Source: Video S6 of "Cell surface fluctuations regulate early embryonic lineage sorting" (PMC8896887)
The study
In the mouse blastocyst, the inner cell mass (ICM) contains precursors of the epiblast (pEPI) and of the primitive endoderm (pPrE), which start out intermixed and later separate. The authors ask which mechanical properties of the cells could account for this, using isolated cells, cell aggregates, embryos and simulations.

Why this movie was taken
To look at cell membranes in a multicellular setting rather than in single cells. ICMs were isolated from E3.75 mTmG+/- PdgfraH2B-GFP/+ blastocysts and three were put together per aggregate, so that enough cells lie on the outer layer to be scored. Left: aggregate 1; right: aggregate 2. White/grey is most likely the mTmG plasma membrane signal (tdTomato); the nuclear PrE reporter (H2B-GFP) is not evident in the frames seen. White boxes probably outline pPrE cells, as in the matching figure. Single confocal z-section, one image every 20 s for about 5 min; the printed clock, partly cropped, appears to be min:s. Scale bars 10 µm. No drug treatment is stated.

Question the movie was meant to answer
How do the surfaces of cells in the aggregates behave over minutes, and does this differ between cells?

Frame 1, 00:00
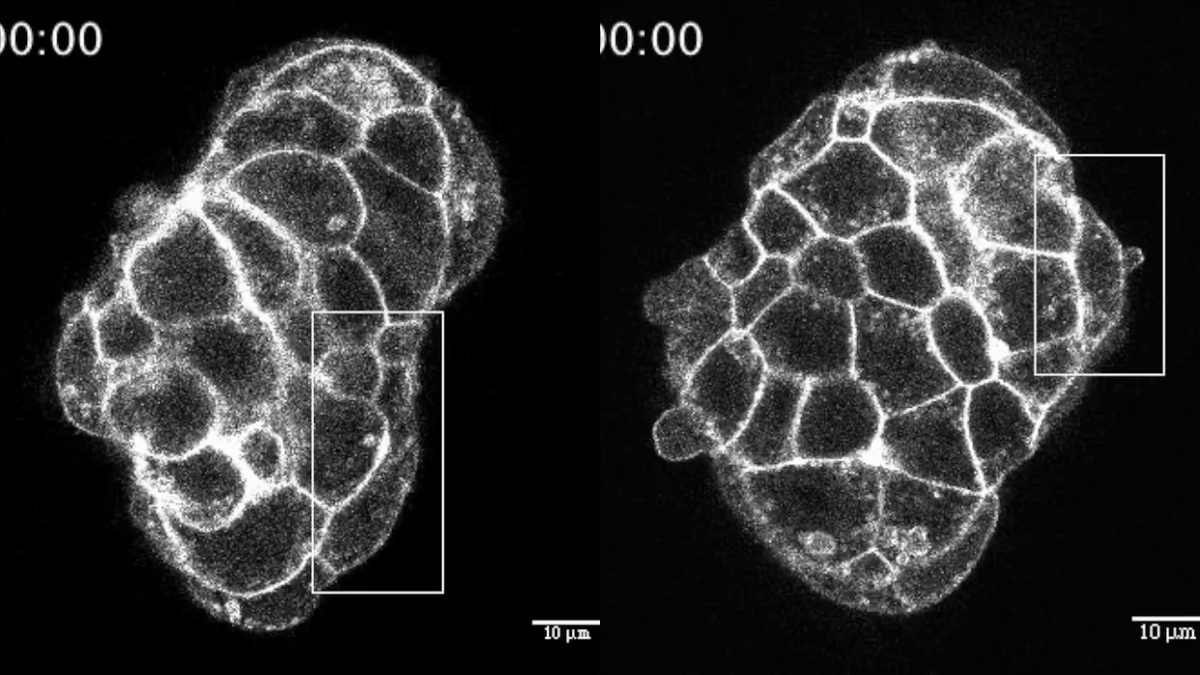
These aggregates are each built from three isolated mouse inner cell masses, mixing epiblast and primitive endoderm precursors that adhere through cadherins while their actomyosin cortex pulls on the membrane from beneath. In embryos the two types start intermixed, and the endoderm precursors end up at the fluid-facing surface. The balance between cortical tension, membrane-cortex attachment and adhesion sets how round, spread or restless each cell is. The experiment asks whether cell surfaces fluctuate over minutes, and whether the two types differ, since a more mobile surface could help a cell shift neighbours and sort.

At the start the cells already cohere: interior cells are packed into polygons with straight, taut-looking contacts, where mTmG is strong partly because two membranes lie together. The free outer membrane is fainter, being single. Several outer cells are flattened over their neighbours, as along the boxed side of aggregate 1, while others bulge. The boxed outer cell in aggregate 2, probably an endoderm precursor, carries a small knob on its free surface, and a larger rounded body projects elsewhere on that aggregate. These could be blebs, where membrane has come off the cortex, but one frame cannot separate them from stable protrusions, small cells or fragments. Without visible H2B-GFP, fate remains an inference.

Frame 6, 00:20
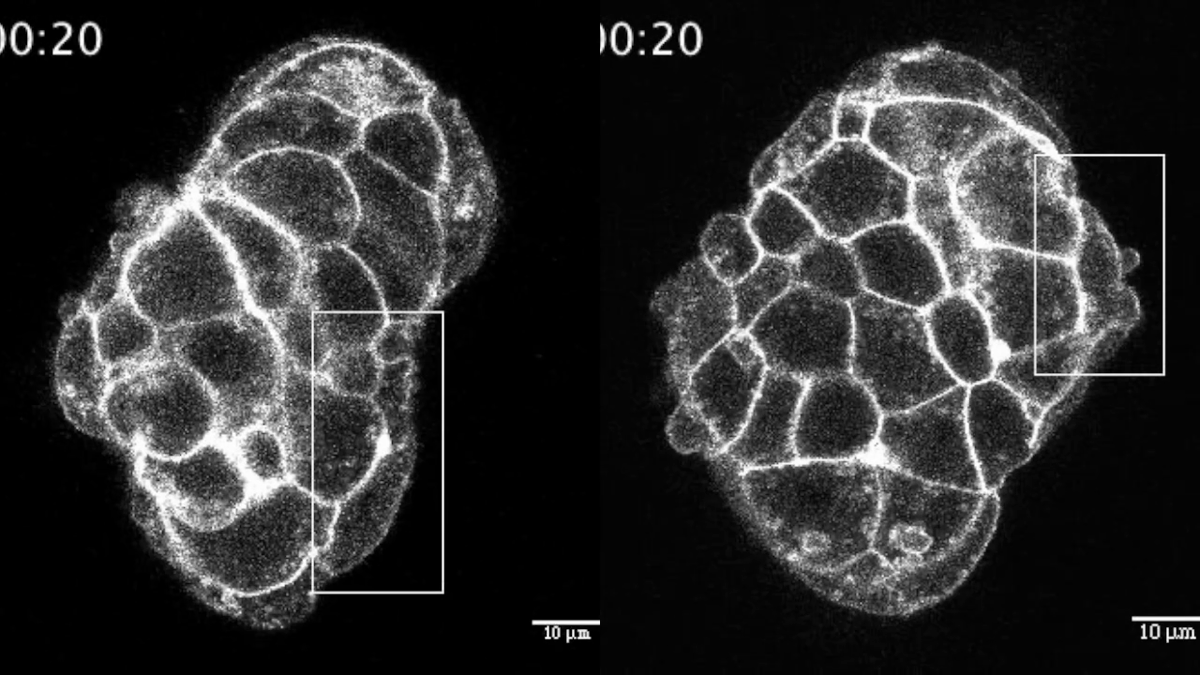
Outer cells are remodelling their free surfaces within 20 s, while the contacts between interior cells hold almost the same polygonal pattern. In aggregate 2, the boxed outer cell keeps its small knob, now rounder, and pushes out a broader bulge beside it. On the opposite side, a rounded lobe now stands out where the outline was flatter, and the large projecting body noted earlier has become smaller.

This speed and rounded shape fit blebbing: cortical contraction raises internal pressure, and membrane swells outward where its attachment to the cortex is weak, until new cortex forms and pulls it back. The shrinking body makes a static fragment less likely, though movement through the single optical plane could also change its size. The broader bulge could instead be an actin-driven protrusion. Interior membranes are probably steadied by adhesion and by neighbours pressing from both sides, so surface activity alone does not yet reveal fate.

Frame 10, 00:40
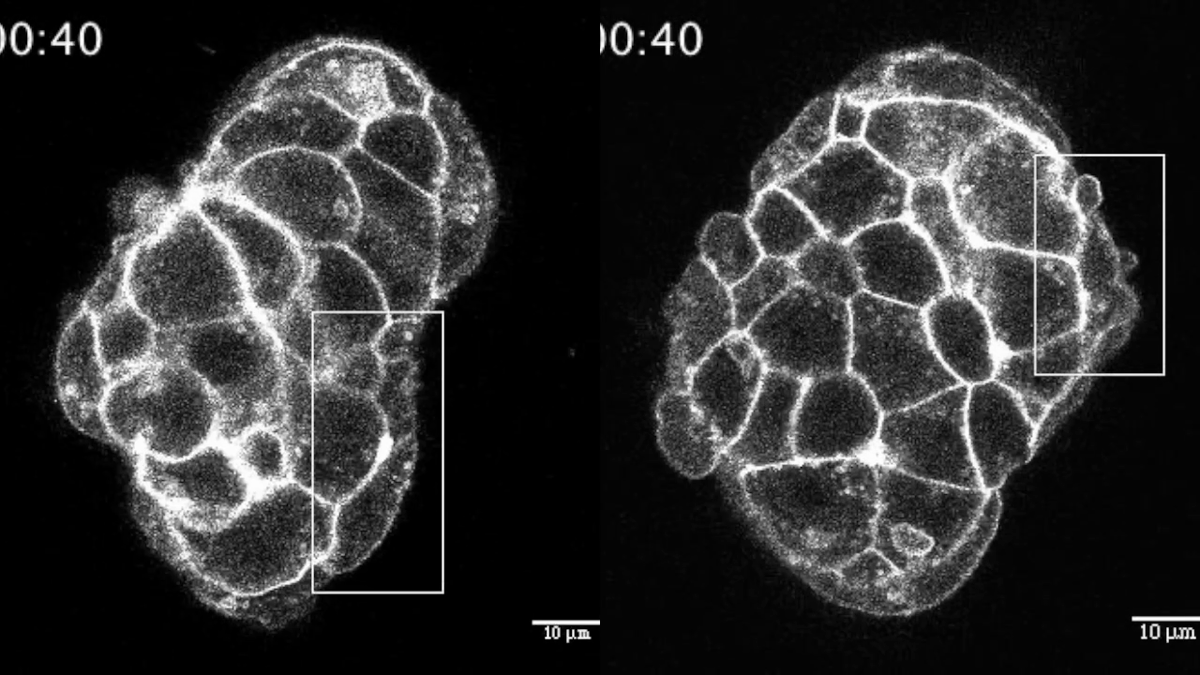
The boxed outer cell of aggregate 2 has shifted its surface activity to a new site: a round, thin-walled bleb a few micrometres across now stands where the free surface was smooth 20 s ago, while the earlier knob has shrunk and dimmed. Growth in one place alongside loss in another fits local cycles of membrane detachment and cortical recovery better than one stable protrusion, although the old knob may partly have left the optical plane.

On the opposite side, the lower rounded lobe has more than doubled in section, to about 80 µm², and the outline between the two lobes has drawn inward. Internal pressure could be driving cytoplasm into the weakly held lobe. A bright membrane separates the retracting surface from the cell behind the lobe, so they probably belong to neighbouring cells, each with its own cycle. In aggregate 1, the boxed side changes more subtly, its ruffled edge becoming smoother.

Interior contacts again barely move, so the activity is concentrated at free surfaces. It is also uneven among outer cells: exposure alone does not make every surface bleb equally.

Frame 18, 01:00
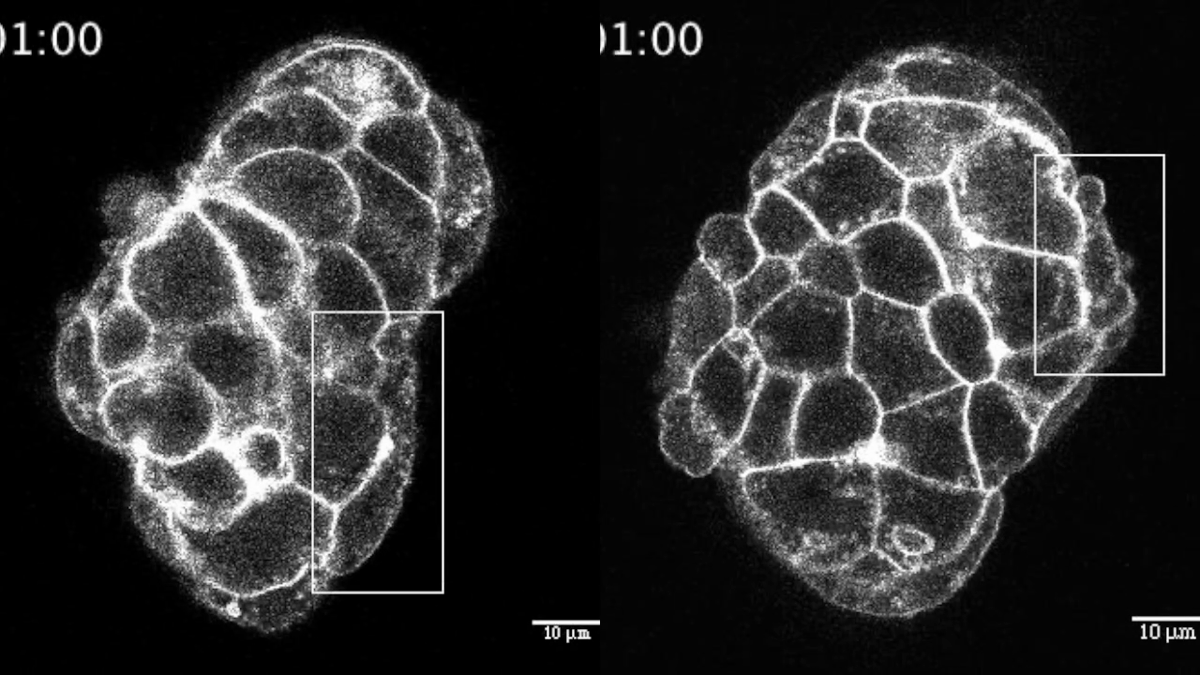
The outer cells now seem to be reining in some surface swellings more than starting new ones. In aggregate 2, the large lower lobe opposite the boxed cell has become slightly narrower, and its round outline is now uneven and indented. In other blebbing cells, actin and myosin reassemble under a bleb's membrane and crumple it as they pull it back, so this lobe is probably entering that phase. A shift through the optical plane could also alter its outline. The upper lobe beside it hardly changes.

The boxed cell's newer bleb persists but is longer, with a less pinched base, while the older knob has faded to a small remnant. Neighbouring sites on one cell are thus at different stages, suggesting that cortical attachment and repair are controlled locally.

In aggregate 1, the boxed free edge stays comparatively smooth. Interior contacts in both aggregates keep their arrangement, so no neighbour exchange accompanies this surface activity yet.

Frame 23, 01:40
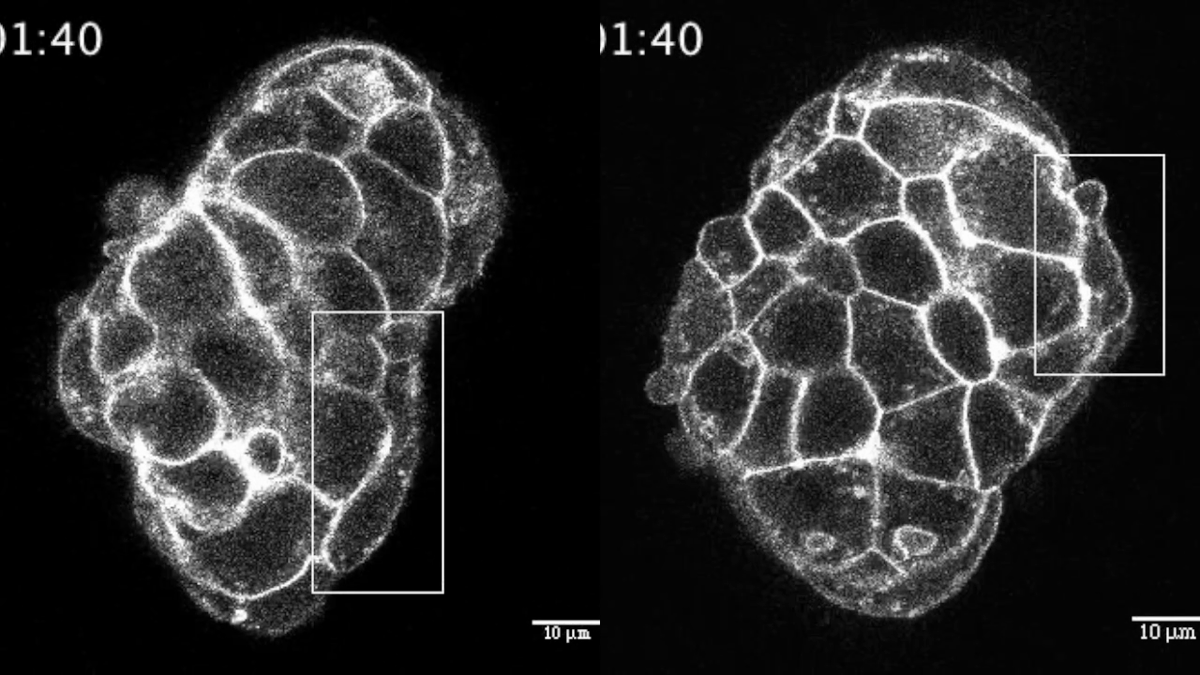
The outer cells of aggregate 2 complete surface cycles and start new ones. The large lobe opposite the boxed cell shrinks within 20 s and is gone from this plane by 01:40, supporting the earlier reading that it was being retracted. It lasted about a minute after swelling, typical of blebs in other cells, where myosin in the rebuilt cortex pulls the membrane back. A small round bleb now stands just above its former site, and a double bleb elsewhere on the aggregate appears by 01:20, then fades. Interior contacts there stay nearly fixed, so a general focus shift cannot explain this turnover.

The boxed cell behaves differently at two sites: its persistent bleb regains a rounder head and narrower neck, while its older remnant disappears into a smoother edge.

In aggregate 1, the upper cell group shifts slightly outward and several membrane profiles in and above the box change together. Drift or rotation through the plane probably explains much of this, so it is not good evidence of neighbour exchange.

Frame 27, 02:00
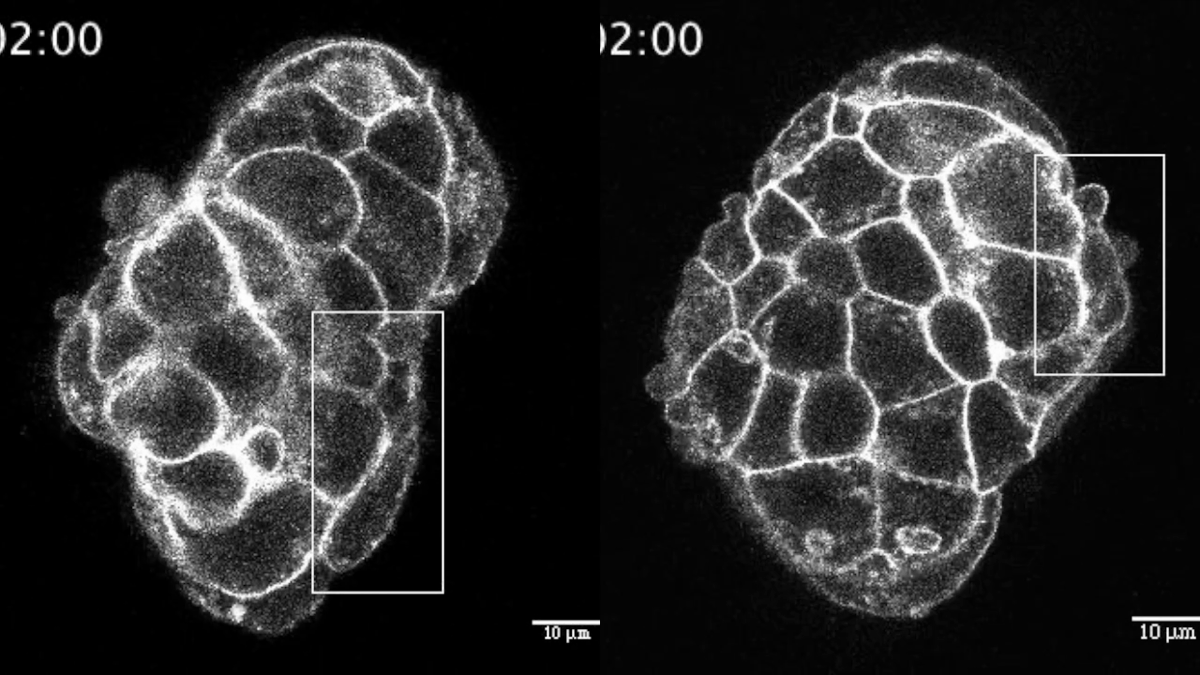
Outer cells keep starting new blebs while older ones persist or fade, so their surface activity is sustained. In aggregate 2, the upper rounded lobe opposite the boxed cell, steady until now, draws in and a small bleb appears on its shoulder. Its cortex probably contracted and pressed cytoplasm through a weak attachment nearby, although tilt through the plane could contribute. Lower on that side, the small bleb has dimmed, while a rounded swelling about 4 µm across rises from the next cell, where the large lobe was lost: that stretch is weakening again within 20 s.

The boxed cell keeps its narrow-necked bleb, now visible for over a minute, and a fainter one emerges farther along the same free surface. One cell can therefore hold one bleb while initiating another, as expected if membrane-cortex attachment fails locally.

In aggregate 1, a small rounded body opposite the box, faintly present since the start, gains a clearer outline, more likely by moving into the plane than by forming anew. The outer edge of the upper group turns ragged, which looks more like ruffling than blebbing, and the boxed edge remains fairly smooth. Interior contacts in aggregate 2 keep their arrangement.

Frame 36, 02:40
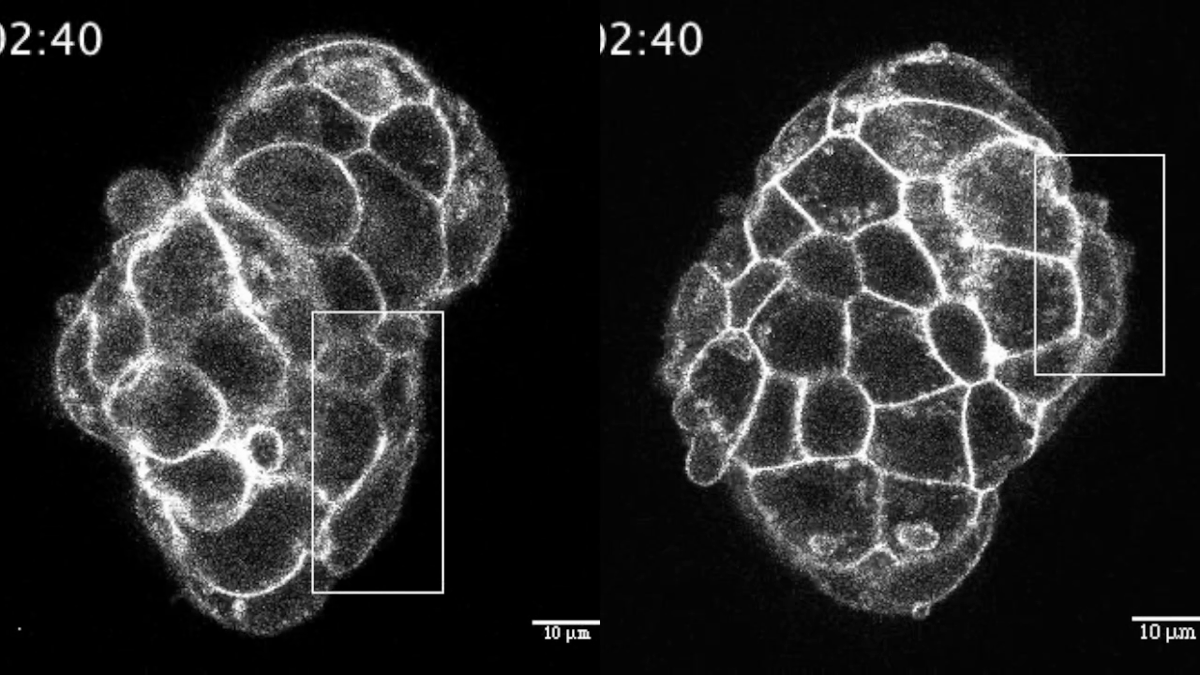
The outer cells of aggregate 2 retract older blebs while inflating new ones nearby. The boxed cell's long-lived bleb becomes angular by 02:20, then shrinks to a dim, irregular remnant, consistent with a rebuilt actomyosin cortex pulling the membrane in. After about two minutes it has outlived the large lobe lost earlier, so recovery probably varies from site to site. The same cell's broader bulge, raised since 00:20, has also sunk back by about 2 µm, slowly enough to suggest a different kind of protrusion. Opposite, the swelling present at 02:00 stays small, and by 02:40 a distinct, finger-like bleb stands beside it. The shoulder bleb above fades as its lobe blurs, so part of that is tilt.

A small knob, 2-3 µm across, appears on the lower free surface of aggregate 2 by 02:20 and keeps its size.

In aggregate 1, the ragged outer edge of the upper group evens out and the large round body opposite the box looks fuller. Lower on that side, the contact between a rim cell and the small round cell beneath it fades, probably because it tilts out of the plane.

Interior cells of aggregate 2 keep their neighbours. Small mTmG-bearing rings and dots, probably endocytic vesicles, change inside them, so stable contacts do not mean their membranes are idle.

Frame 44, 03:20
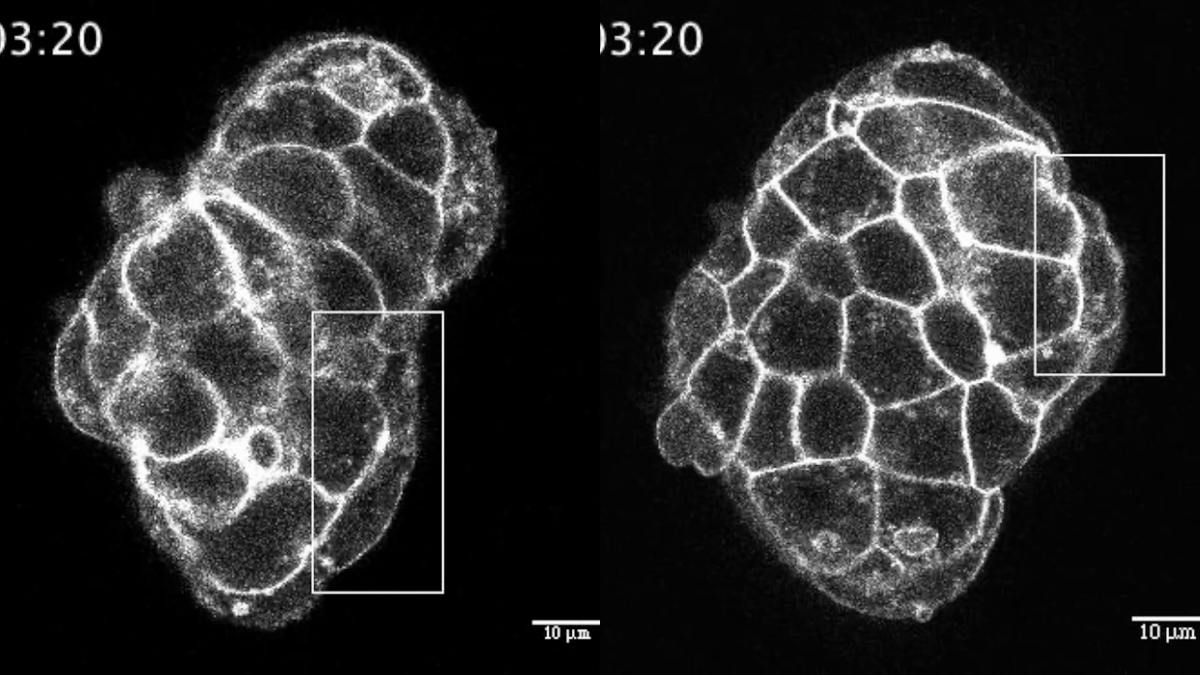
The boxed outer cell of aggregate 2 is settling: at 03:00 a shrinking remnant of its long-lived bleb still projects and the edge is uneven, and by 03:20 it has merged into a nearly smooth arc. This gradual loss, rather than a sudden disappearance, fits membrane drawn in by a rebuilt cortex, so one cell seems able to pass from active to calm.

The opposite side does the reverse. The small swelling there inflates within 20 s into a broad, rounded lobe, while the finger-like bleb beside it persists as a smaller, lower lobe that is shortening by 03:20. Inflation is fast and the swollen state lasts longer, as expected if pressure fills a detached patch before new cortex can contract. Renewed swelling on the stretch that lost a large lobe by 01:40 suggests that weak attachment recurs there, probably in the same cell.

In aggregate 1, a small bleb appears on the outer cell of the upper group by 03:00 and remains, while the rounded body opposite the box dims. The contact beneath one rim cell on that side can no longer be traced and several others blur, so drift or tilt probably contributes and neighbour relations there cannot be followed. Interior cells of aggregate 2 keep their neighbours.

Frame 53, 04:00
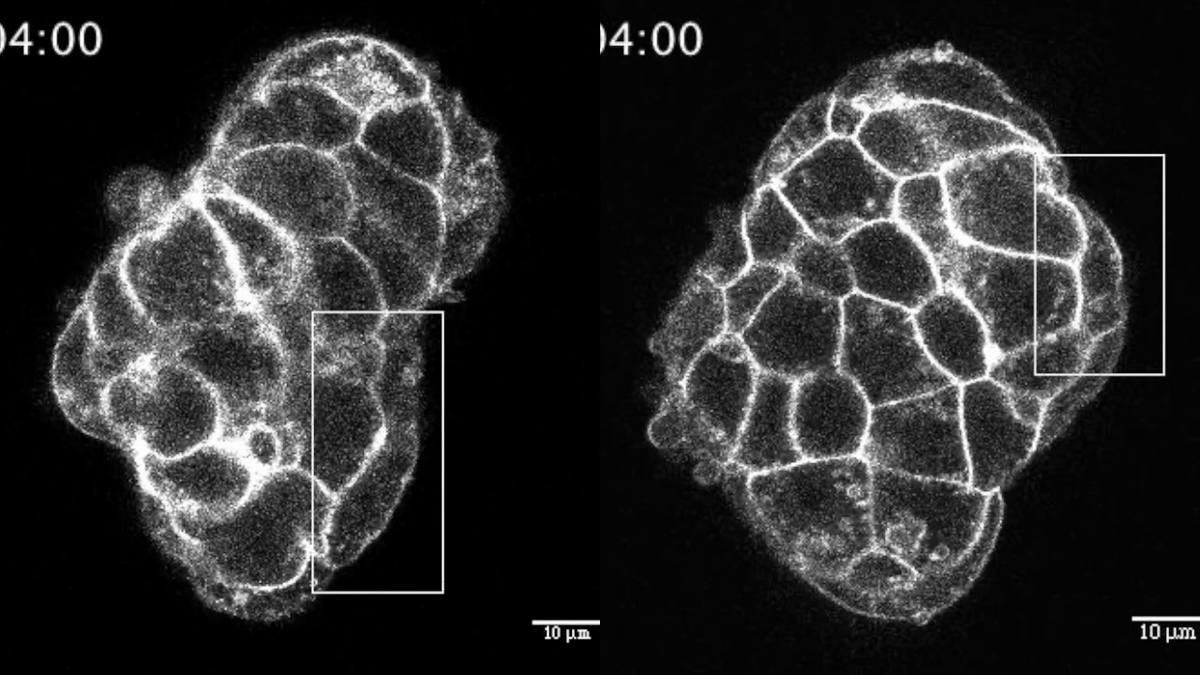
The outer cells opposite the box in aggregate 2 move from inflation to recovery, then swell again on a smaller scale. The broad double lobe becomes a single angular one pressed against its cell by 03:40, and by 04:00 a small round bleb and a few lesser knobs occupy the same stretch. A rebuilt cortex probably pulled most of the membrane in, leaving or reopening small weak spots. The smooth outer cell above turns jagged in the last 20 s, which could be crumpling during retraction or actin-driven ruffling.

The boxed cell stays smooth, extending its calm period to about 40 s while the opposite side remains active.

In aggregate 1, the outer cell of the upper group becomes spiky, more like ruffling than blebbing, after a membrane ring stands out briefly inside it at 03:40; the boxed edge changes little.

Interior cells of aggregate 2 still keep their neighbours; opposite the box in aggregate 1, the contact lost from view has not returned clearly. A bright vesicle-like spot appears in one interior cell of aggregate 2 by 03:40, then is lost or moves. A triangular profile widening between two lower cells is probably a cell entering the plane, not neighbour exchange.

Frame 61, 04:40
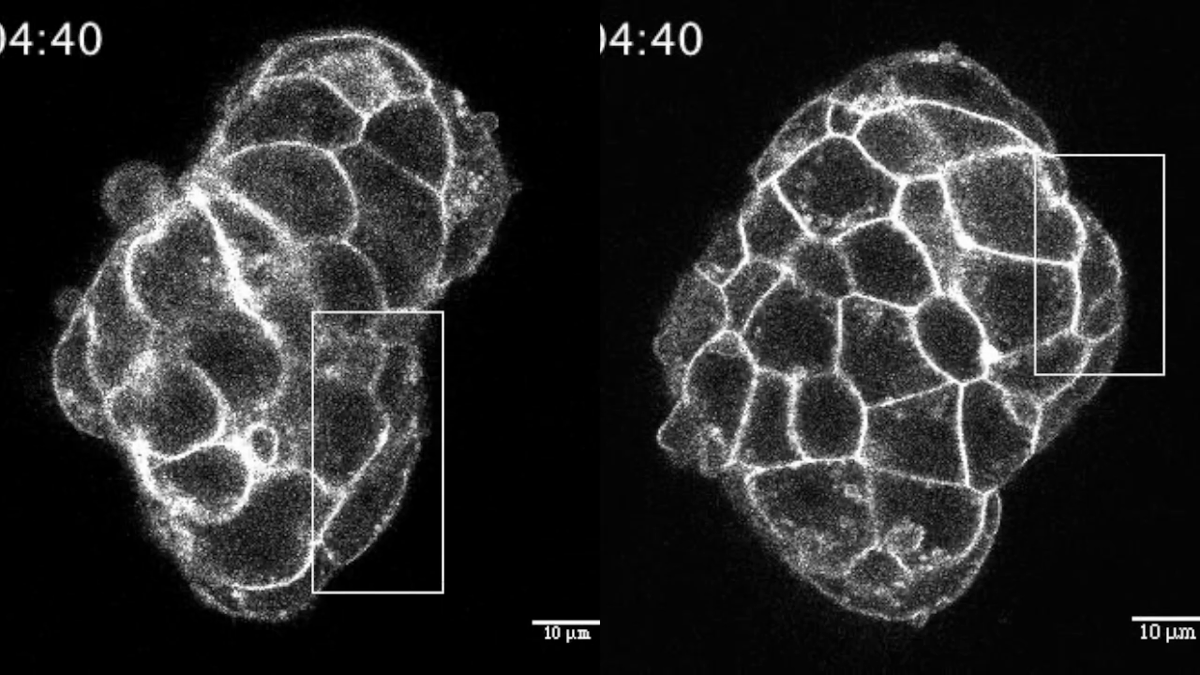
The outer cells of aggregate 2 run through another fast cycle opposite the boxed cell. The small bleb there swells by 04:20 into a round, thin-walled lobe, and by 04:40 it has turned angular and partly drawn in, again consistent with myosin contracting a rebuilt cortex. The jagged cell above still has a pointed corner at 04:20 and keeps a blunt shoulder at 04:40, so it recovers more slowly. The boxed cell remains smooth, lengthening its calm period to more than a minute. The small knob on the lower surface is still there after more than two minutes, so not every projection cycles.

In aggregate 1, the spiky outer cell of the upper group rounds off by 04:20, then carries a small knob on its shoulder and a pointed tip by 04:40. One cell can therefore probably switch between ruffling and blebbing. New profiles in the box arrive as contacts elsewhere sharpen, so they fit drift through the plane better than cell movement.

Interior cells of aggregate 2 keep their neighbours after nearly five minutes, and vesicle-like spots again line one contact, as they did at 01:00 and 03:00. Free surfaces fluctuate repeatedly but unevenly; without visible H2B-GFP, this movie alone cannot assign that difference to fate.

